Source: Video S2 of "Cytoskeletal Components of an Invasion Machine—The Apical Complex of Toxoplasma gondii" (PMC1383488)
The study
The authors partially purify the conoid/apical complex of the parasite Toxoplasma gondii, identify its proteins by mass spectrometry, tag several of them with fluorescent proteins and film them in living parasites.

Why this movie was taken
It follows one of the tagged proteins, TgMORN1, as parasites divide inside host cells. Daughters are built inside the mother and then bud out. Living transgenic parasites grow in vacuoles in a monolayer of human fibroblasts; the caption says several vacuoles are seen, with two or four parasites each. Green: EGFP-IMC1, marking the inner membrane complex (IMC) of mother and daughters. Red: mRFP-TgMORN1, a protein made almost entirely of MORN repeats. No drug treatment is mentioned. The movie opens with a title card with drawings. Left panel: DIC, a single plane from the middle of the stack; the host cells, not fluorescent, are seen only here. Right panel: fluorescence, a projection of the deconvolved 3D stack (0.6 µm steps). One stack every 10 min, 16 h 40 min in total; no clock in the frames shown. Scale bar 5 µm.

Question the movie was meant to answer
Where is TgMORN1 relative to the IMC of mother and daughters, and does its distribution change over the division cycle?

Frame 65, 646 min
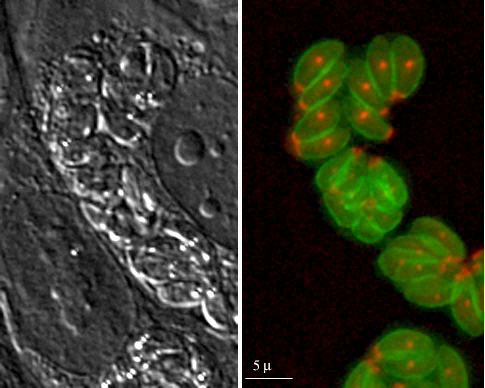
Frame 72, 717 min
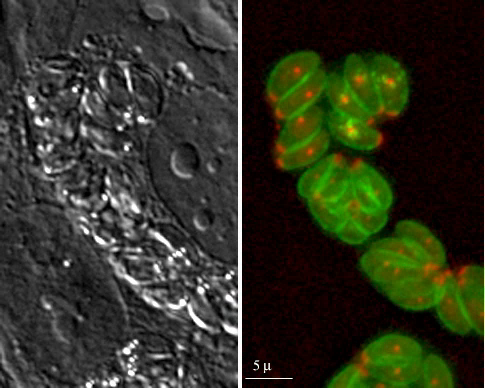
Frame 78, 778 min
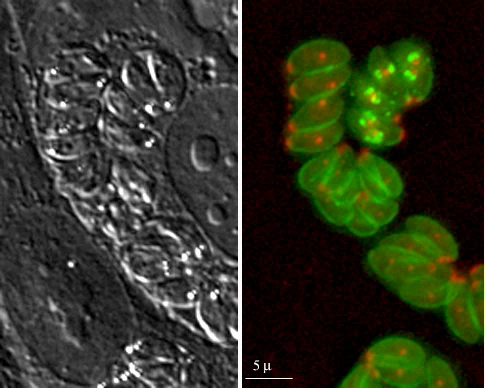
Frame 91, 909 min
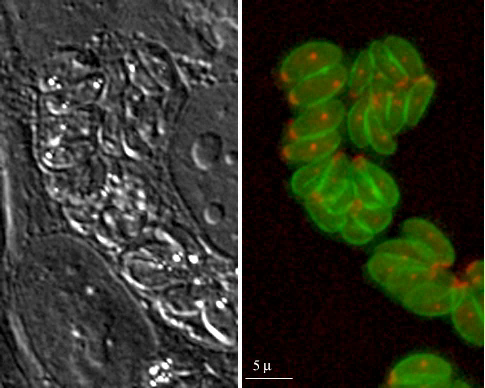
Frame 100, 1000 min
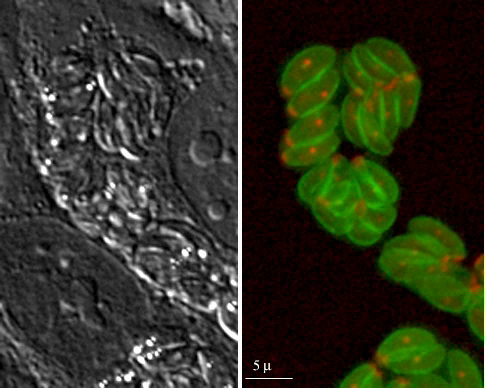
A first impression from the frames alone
Daughters built back to front relative to their mother, with their bases ending in a separate patch. Frames: around 848-879 min TgMORN1 bars in the outermost mother lie at the end opposite her own TgMORN1 cap, so her daughters' bases point toward her apical side. Other bars in the group lie between mothers. From about 909 min basal TgMORN1 forms more than one cluster, and a patch apart from the main band remains on the side facing the undivided stack at 1000 min. Knowledge: daughters usually share the mother's polarity, although exceptions may occur. Inference: this group's outermost mother spent hours slanted with her base apart, so bud polarity may be set by centrosome or nucleus position rather than by the maternal axis. Reversed daughters may also lack a normal connection to the maternal base, which would explain the separate patch.

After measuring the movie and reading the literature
Sister parasites built facing opposite ways inside mothers
In one group of four dividing Toxoplasma, all four mothers built their two daughters base to base, one facing the mother's front and one her rear, and the eight offspring ended as two opposed rows whose bases meet away from the mothers' old bases.

What could not be tested comes first. There are no 3D stacks and no apical, centrosome or residual-body marker here, so direction is read from MORN1 bars in projections. Angles use hand-placed seeds, and a seed-free score clearly supported only one of three foursome mothers tested.

Toxoplasma builds two daughters inside each mother, normally both facing her front. TgMORN1 marks the base of mother and daughters. In the upper-right foursome, 4 of 4 mothers contain sisters base to base, one facing the maternal front and one the rear. Sister angles at frames 82-84 are 162-172 degrees, and jittering the seeds 300 times keeps them above 130. Parallel pairs measured in the same way give 9-28 degrees.

The first reader's account needs correcting. In the outermost mother only one daughter is reversed at frames 81-83; her sister swings round at frames 84-85, as they emerge. Nor is the slanted mother special.

The pattern is not general. In the lower vacuole 1 of 4 mothers has opposed sisters, two are parallel and normal, and one has parallel sisters of undecided direction. None of 3 measured two-to-four mothers shows it. All counted cases come late in the film and in the four-to-eight division, so generation, crowding and imaging stress cannot be separated.

The separate patches are seen: about three basal clusters at frames 86-90, with about three cells pointing up and five down, partly merging along a midline by frames 92-100. One maternal cap, followed by hand, fades to near background by frame 92. The patches are best read as places where sister bases meet. A missing connection is neither shown nor needed.

The cause is untested. Spindle poles seem to lie between the cups early on, which suggests that the direction of pole separation sets bud direction; the seed-free score does not secure this for two mothers.

The source text and cartoon do not mention opposed daughters, and Fig 6D shows parallel pairs. But Fig 10, with tubulin and centrin, shows 1 of 4 mothers with opposed daughters at 200-220 min. The nearest paper opened, PMC6372287, already names up/up, up/down and down/down daughters, mostly up/up in wild type; PMC6785269 gives 94.6% same orientation in complemented parasites. What is left as new is the live fate of opposed sisters in one vacuole: resorting into two arrays around new basal clusters. That is a single event and a new case of a known kind.

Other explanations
1) Projection or neighbours' bars (0.1): the reader's own refutation needs 3D stacks, not available. Against: a projection shortens but does not reverse an axis, and M4 is fairly isolated. For: M3's two bars overlap.
2) Buds start normal and rotate inside the mother (0.2): M4's upper daughter does swing at f83-85, and early M1/M3 are not separated by the seed-free score; but opposition is visible by f80-82.
3) Stress from 13 h of imaging, two tagged proteins or crowding as contributor (0.4): all 5 counted cases are in later, four-to-eight divisions, so age of film and generation cannot be separated; the middle vacuole also stalls. Fig 10 shows a case in another line within 250 min.
4) Reversed daughters lack a basal connection (0.1): bases gather with those of sisters; cytoplasm continuity not visible.
5) Slanted outermost mother sets it (0.05): 4 of 4 mothers do it.

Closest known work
PMC6372287 (opened), nearest: scores up/up, up/down and down/down daughters in fixed cells; wild type predominantly up/up, FRM2 knockout has more up/down and down/down; cites altered orientation after MyoF loss (Jacot 2013, not opened). Same: the arrangement. Differs: no live fate, mutants.
PMC6785269 (opened): 94.6% of daughters in the same orientation in complemented wild type, 42.9% without CAP. Same: a minority misoriented without the mutation. Differs: fixed cells.
PMC1383488 (source, opened): unremarked example in Fig 10.
PMC2924399 (abstract only): double-headed parasites without MORN1 and without a basal complex; here basal MORN1 forms.
PMC4134349, PMC3519896 (opened, word search only): nothing found on reversed daughters.
PMC99607: not available.
Left as new: the live fate of such sisters, and all four mothers of one vacuole showing it.

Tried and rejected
Seed-free polarity score: supports M2, fails to separate early M1 and M3 from parallel pairs. Lower-vacuole LL mother: direction undecided because her cap is uncertain. Middle vacuole: too crowded to count. Saturation and repeated frames excluded for f82-100. Rejected: reversal specific to the slanted mother, and both her daughters reversed from the start.

